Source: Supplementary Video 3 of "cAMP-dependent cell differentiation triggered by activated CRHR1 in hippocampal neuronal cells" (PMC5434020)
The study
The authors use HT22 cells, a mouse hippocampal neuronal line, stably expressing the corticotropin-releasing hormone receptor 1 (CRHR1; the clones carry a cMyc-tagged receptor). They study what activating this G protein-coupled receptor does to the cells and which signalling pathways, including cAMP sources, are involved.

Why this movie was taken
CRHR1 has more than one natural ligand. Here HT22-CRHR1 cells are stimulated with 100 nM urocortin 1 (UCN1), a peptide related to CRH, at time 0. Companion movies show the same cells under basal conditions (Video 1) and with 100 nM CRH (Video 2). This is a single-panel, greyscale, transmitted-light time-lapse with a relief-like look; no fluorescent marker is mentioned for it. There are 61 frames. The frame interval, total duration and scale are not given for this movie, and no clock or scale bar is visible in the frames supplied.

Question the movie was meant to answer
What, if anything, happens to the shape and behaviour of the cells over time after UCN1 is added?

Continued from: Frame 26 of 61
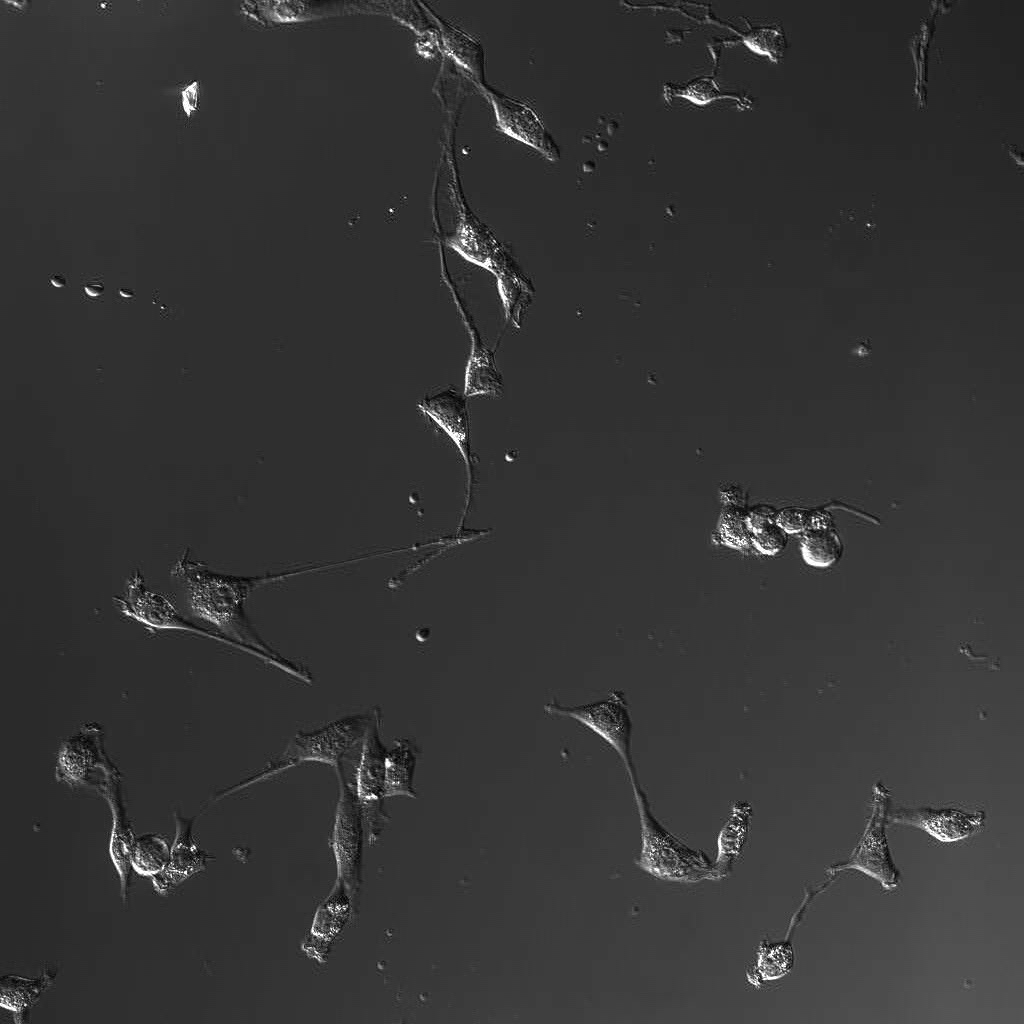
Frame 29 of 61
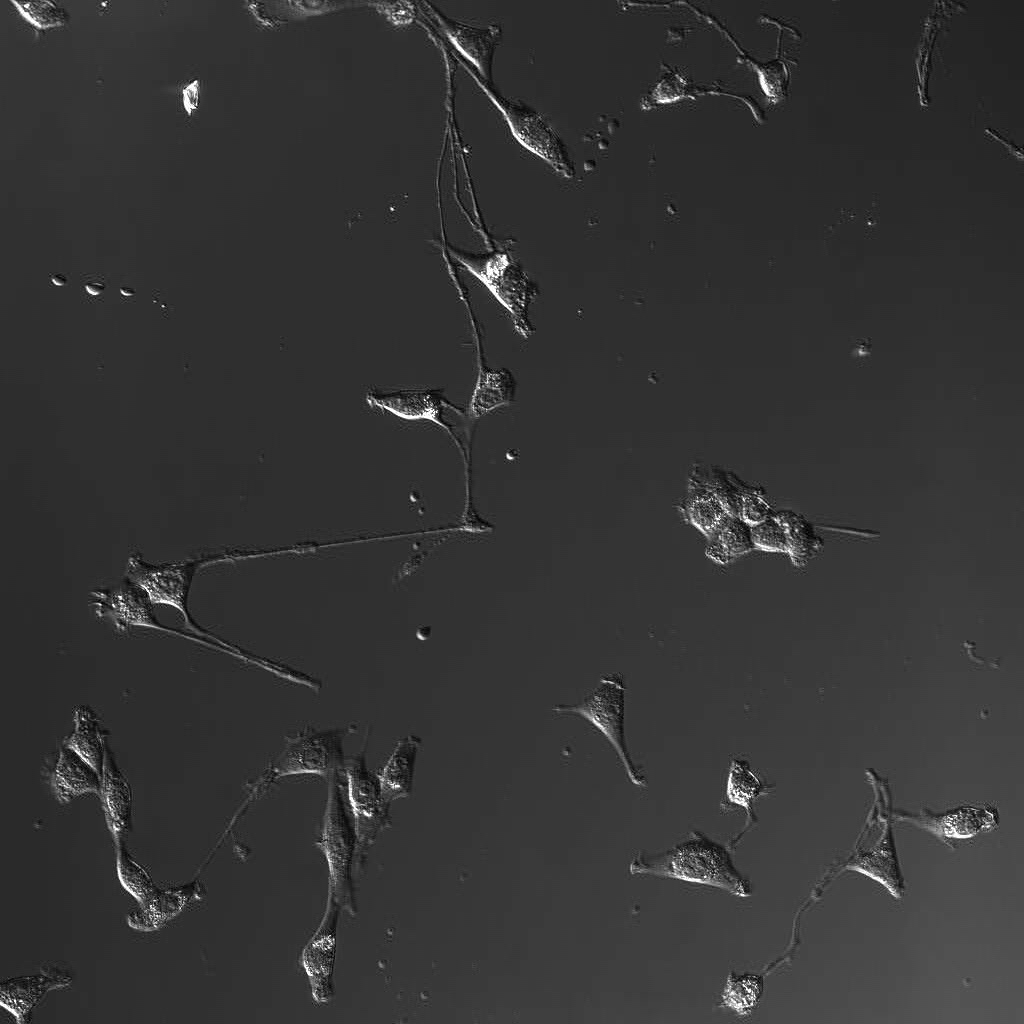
The second mitotic burst is ending as cells re-spread. In the right-hand group, the smooth ball seems to have cleaved: adjoining round lobes appear one frame later, then flatten into a compact island with ruffled margins. The left-hand chain's round cell also becomes elongated, and bodies now lie in line along the process, probably daughters, though cleavage is not resolved.

The isolated pair keeps its bridge for two frames, then loses it within one. Each sister retains only a short or tapered stump, most simply because adhesion failed under tension and the remnants retracted.

In the upper-middle chain, two overlapping cells hang from a broad process that opens into separate slender strands as the bodies shift away, so thinning here probably reflects membrane withdrawing between anchored tracts, and the strands need not all belong to one cell. By contrast, a top daughter sprouts a fresh forked process.

Cells under UCN1 thus still diverge, some elongating, others clustering compactly; no uniform neurite-like response is visible.

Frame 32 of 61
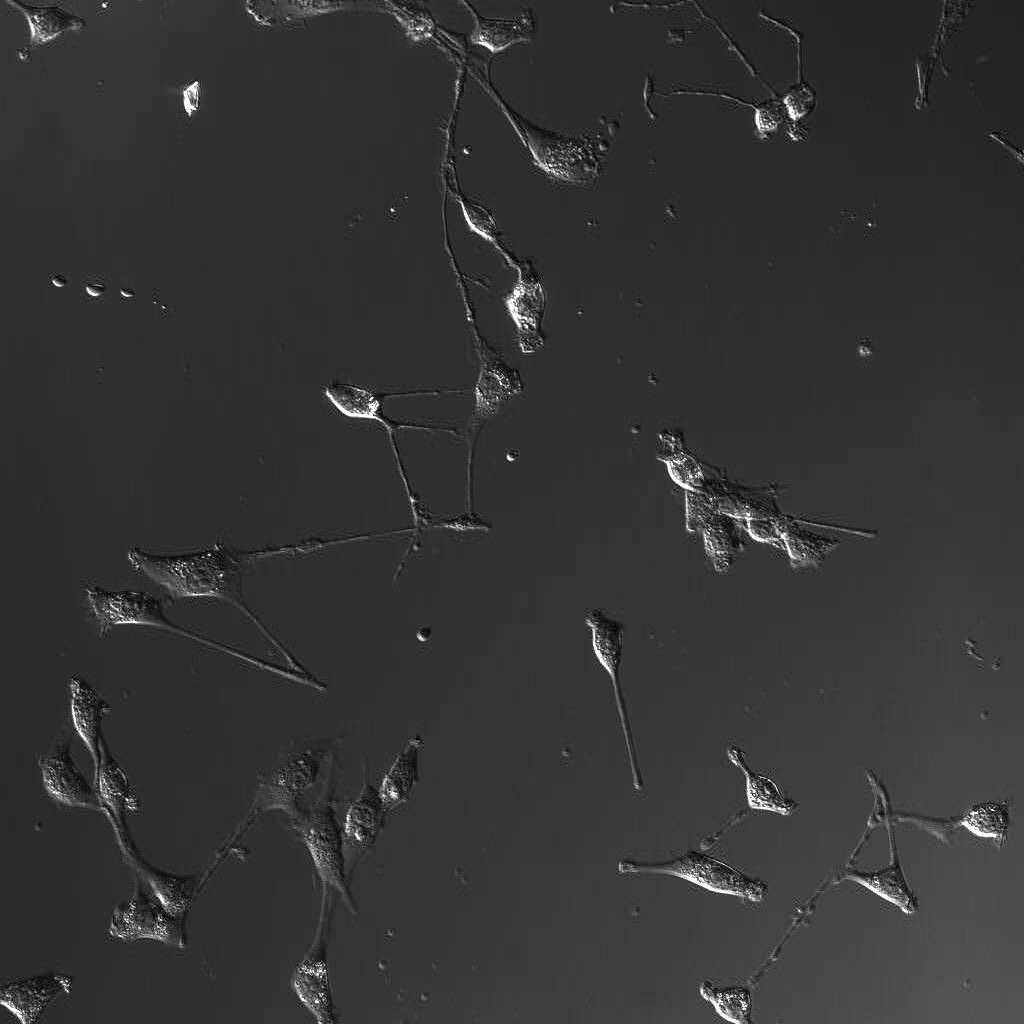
Crawling and separation now dominate, and most new thin processes are still drawn out between moving bodies and fixed anchors. The isolated pair's upper sister loses its side process within one frame, then moves away from its stationary tail tip, becoming monopolar with a longer tail. Lower in the upper-middle chain, a broad contact opens as one cell backs away, leaving several threads to its neighbour and to a shared foot: retraction between retained adhesions rather than growth-cone advance.

Higher in that chain, one of the two overlapping bodies slides out along the strands, and a side process then retracts abruptly.

The compact right-hand island loosens into elongated, overlapping cells, so its compactness was transient. Conversely, the top daughters round up side by side while keeping long arms; no new division is evident. UCN1-driven cAMP could ease contraction, but ordinary motility still suffices.

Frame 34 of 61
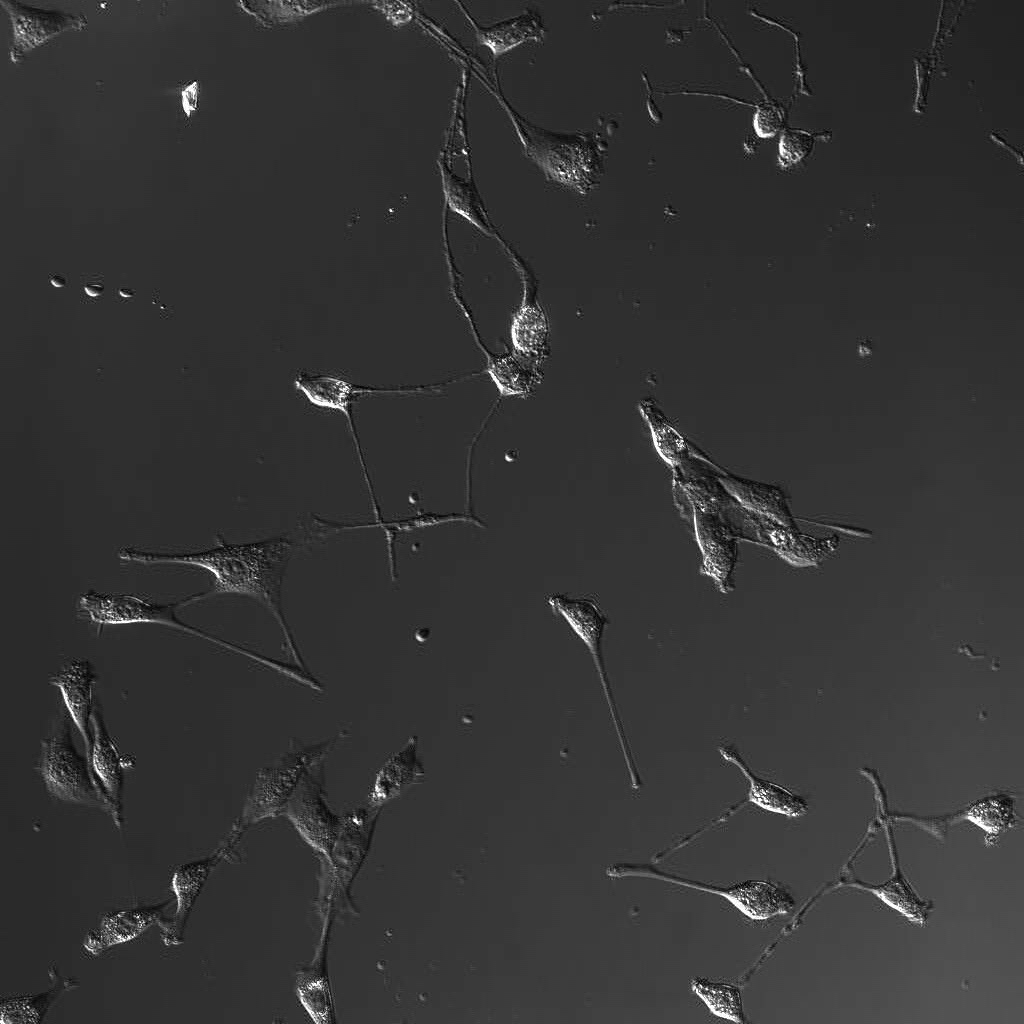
The cells are still pulling apart, and the new contrast is between tethers that slide and stretch and tethers that fail. In the upper-middle chain, the left cell crawls outward: its two side threads converge, then appear as one longer thread, while its lower leg shifts along the cross-strand. Such zipping and sliding suggests processes under tension, held to each other as much as to the dish. On the opposite side, the trailing body reaches its neighbour, drawing its own tail out behind it.

Within the last frame, the triangular cell's link to that strand thins to a near-break as its body moves in and flattens. In the left cluster, the upper trio's bridge retracts to a short tip, and the lower clump separates into two elongated bodies.

The lower daughter of the isolated pair also becomes clearly monopolar as its body advances from a nearly fixed tail tip. The top daughters stay round, so the response remains mixed. Any cAMP-driven easing of contraction is unproven.

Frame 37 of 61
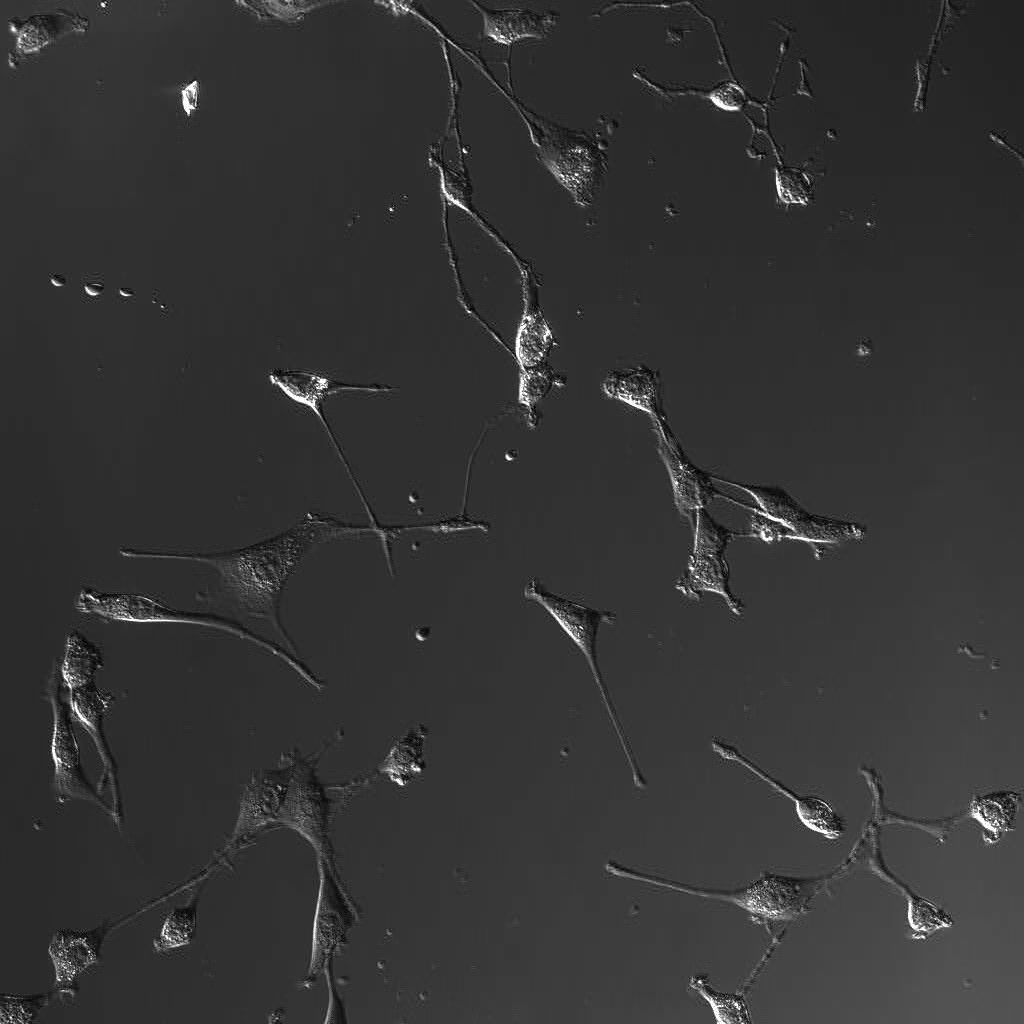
The cells are redistributing tension as some links snap and others zip together. In the upper-middle chain, the left cell's side thread detaches from the neighbouring body within one frame, and its free end then retracts to a short, blunt process, as expected of a tether under load. The triangular cell's near-broken link instead recovers, becoming a broad arm continuous with the cross-strand, so last interval's thinning did not lead to separation.

At lower right, the upper cell also loses its thread and crawls off as a monopolar cell. Its neighbour slides into the adjoining network, where two arms of a loop merge into one Y-shaped junction, probably by adhesion between processes minimising their length.

A cell at the end of the right-hand group pushes outward behind a ruffled front, still joined by a narrow neck that carries more than one strand; part of that neck may be a neighbour's process lying alongside its own tail. The rounded top daughters separate along their arms without dividing. Long processes are now widespread, but whether UCN1-driven cAMP biases the cells toward them remains untested.

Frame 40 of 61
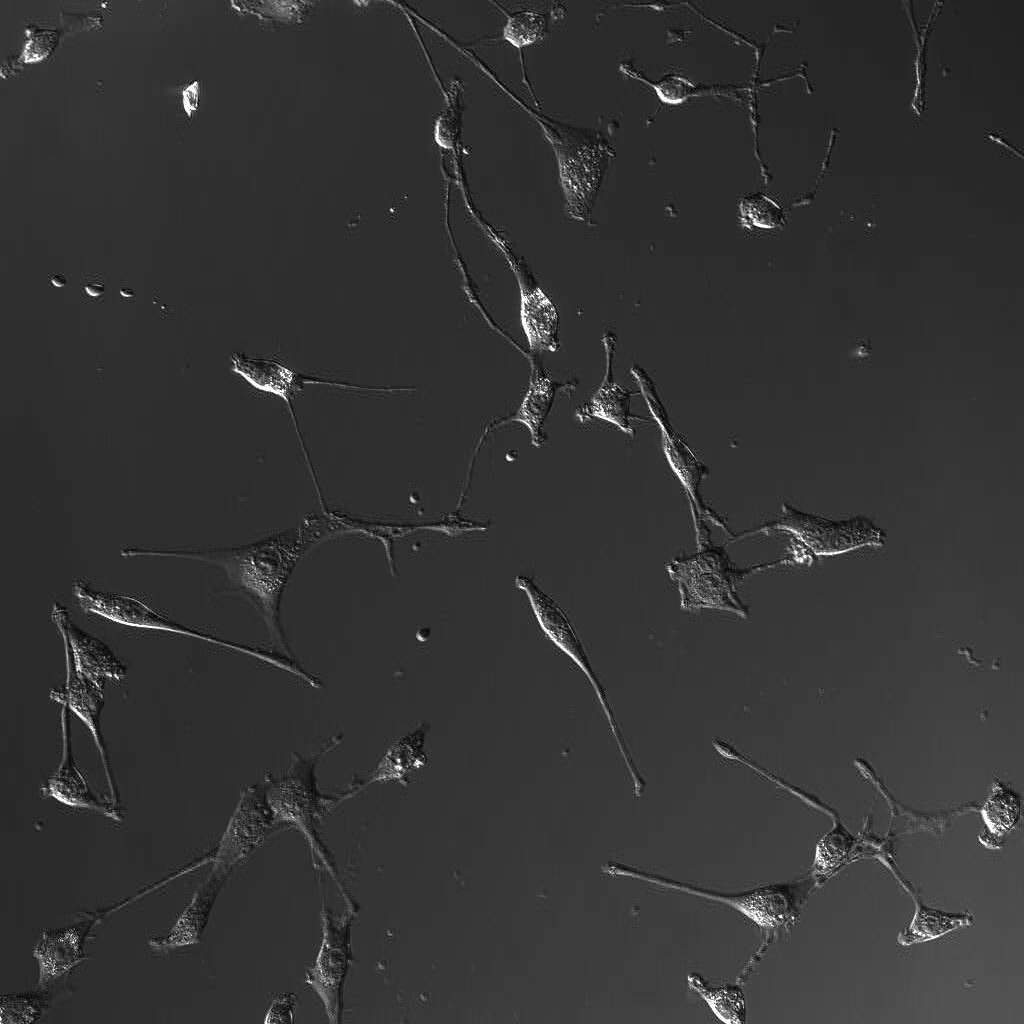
The cells now extend some processes by genuine tip advance, alongside the usual towing. While still tethered from behind, the cell leaving the right-hand group pushes a new process into open space over two frames as its body hardly moves, which implies actin-driven protrusion, probably consolidated by microtubules. Its rear link then fails until only hair-fine strands touch the neighbouring process, whose free tip stays beside it. The lower top daughter also sends out a new arm within one frame, then loses visible contact with its sister's arbor.

In the upper-middle chain, the left cell's retracted side process re-extends within one frame, so snapping was reversible; its lower leg slides along the cross-strand, leaving the old spur behind. Towing continues at lower right, where a monopolar cell lengthens its tail from a fixed tip and joins the network.

No new division is evident. This outgrowth fits a neurite-like response better than towing does, but its dependence on UCN1 or cAMP remains unshown.

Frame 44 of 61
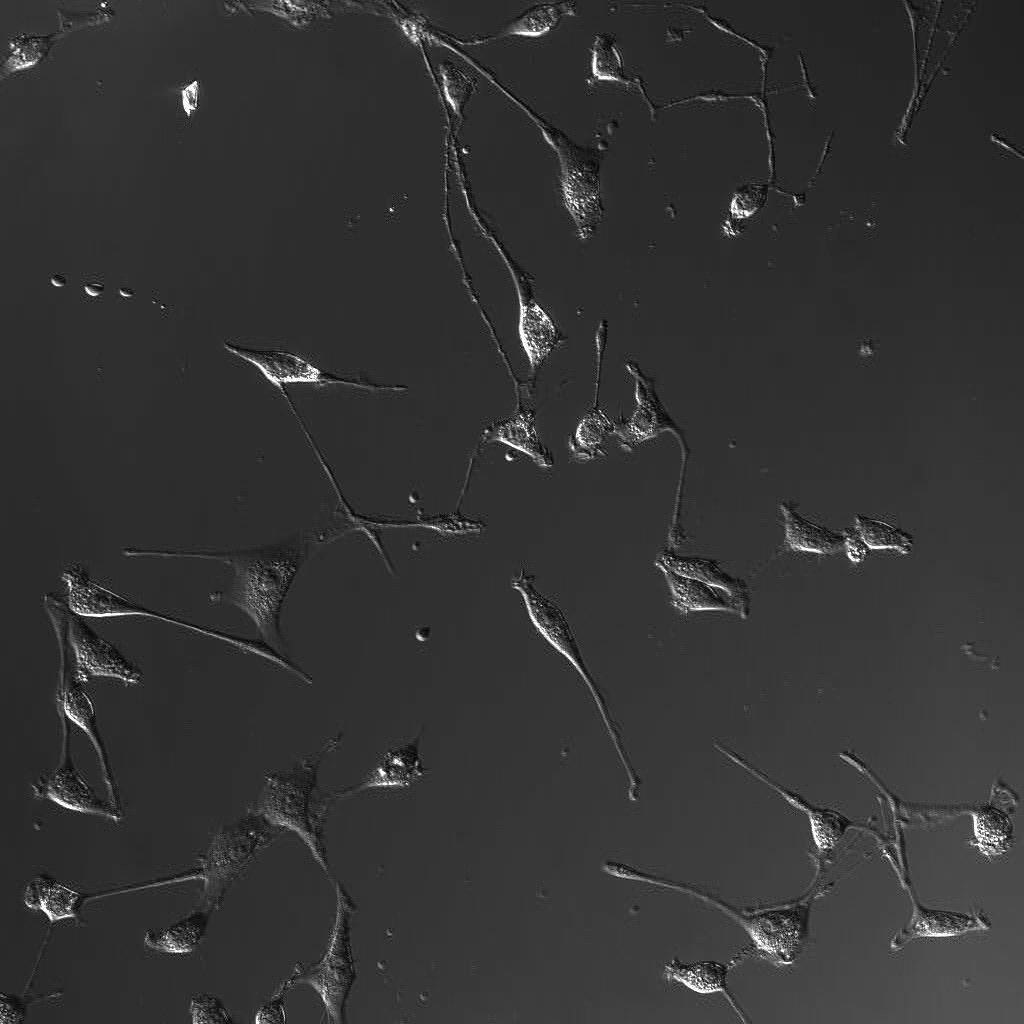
The cells are now moving on tails that anchor them yet let the body swing. Beside the upper-middle chain, a small cell breaks clear of its right-hand neighbour, then spreads and moves over to the chain's lowest cell, regaining a single thread to that neighbour for a frame. It then drops the thread, rounds within one frame, and swings back to meet the neighbour, while its tail tip stays nearly fixed. Rounding without cleavage, and partial re-spreading, favour contraction and adhesion release over mitosis. Repulsion after contact is possible but unproven.

The upper top daughter's body runs out past its old process tip, leaving a longer tail. In the right-hand group, the compact square cell resolves into two parallel bodies and its partner into two more. No mitotic rounding precedes this, so overlapping cells are probably separating.

The triangular cell's arm to the cross-strand thins again, so its earlier recovery was temporary. The isolated monopolar cell hardly changes, showing that long shapes can persist. A specific UCN1 effect remains untested.

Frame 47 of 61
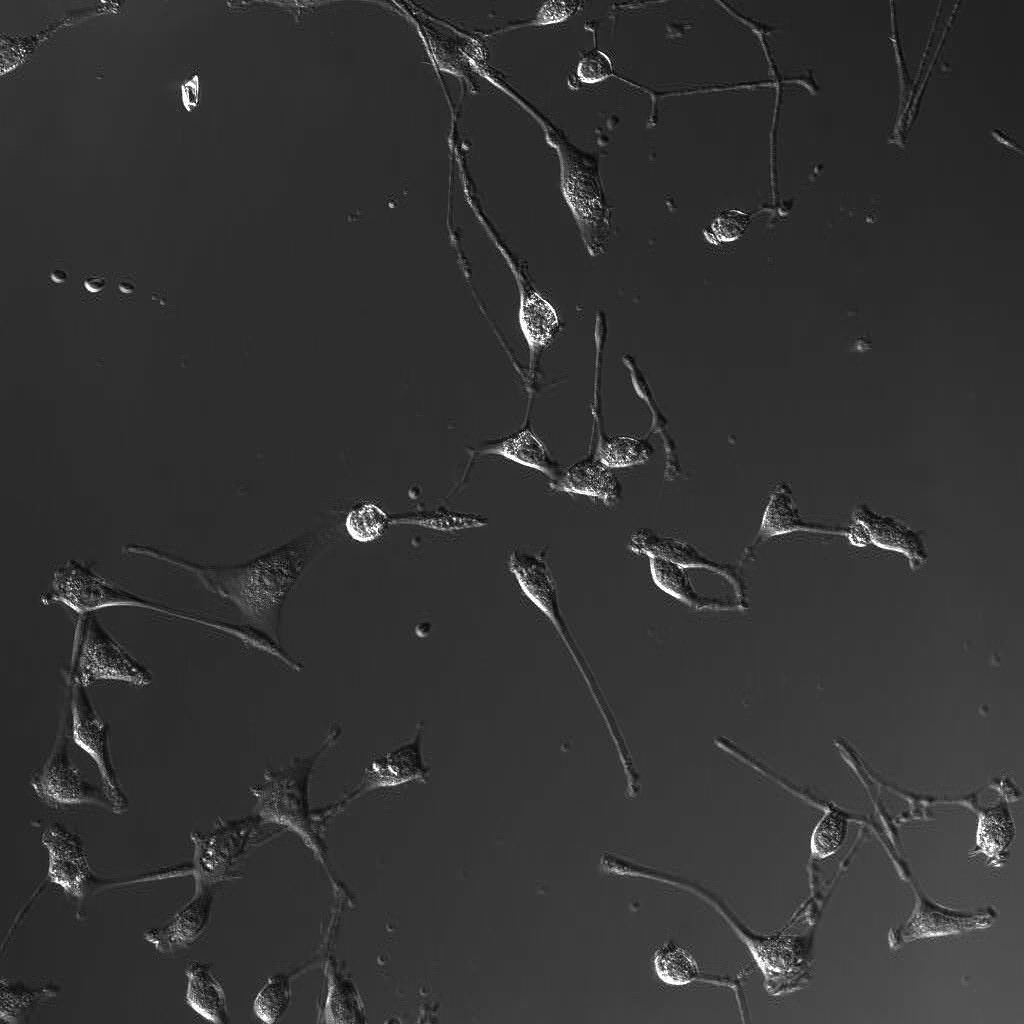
Rounding returns, and once more it erases a whole set of processes almost at once. In the upper-middle chain, the left cell keeps its three arms for one frame, drawing its body slightly inward, and by the next has become a smooth ball where its lower leg met the cross-strand. Its other arms apparently lost adhesion while that foot held, so cortical tension probably pulled the body there. Mitotic entry is likely, as in the earlier snap-back, but it has not cleaved. At lower right, another cell rounds while keeping its process, also possibly entering mitosis.

Beside the chain's lowest cell, the small cell and its neighbour draw together against it. The neighbour's body slides off its process, and its link to the right-hand group thins, then vanishes. There, the parallel bodies open into a ring, supporting separation of overlapping cells.

The isolated monopolar cell still persists. Long shapes under UCN1 are therefore individually reversible, and any cAMP bias remains unproven.

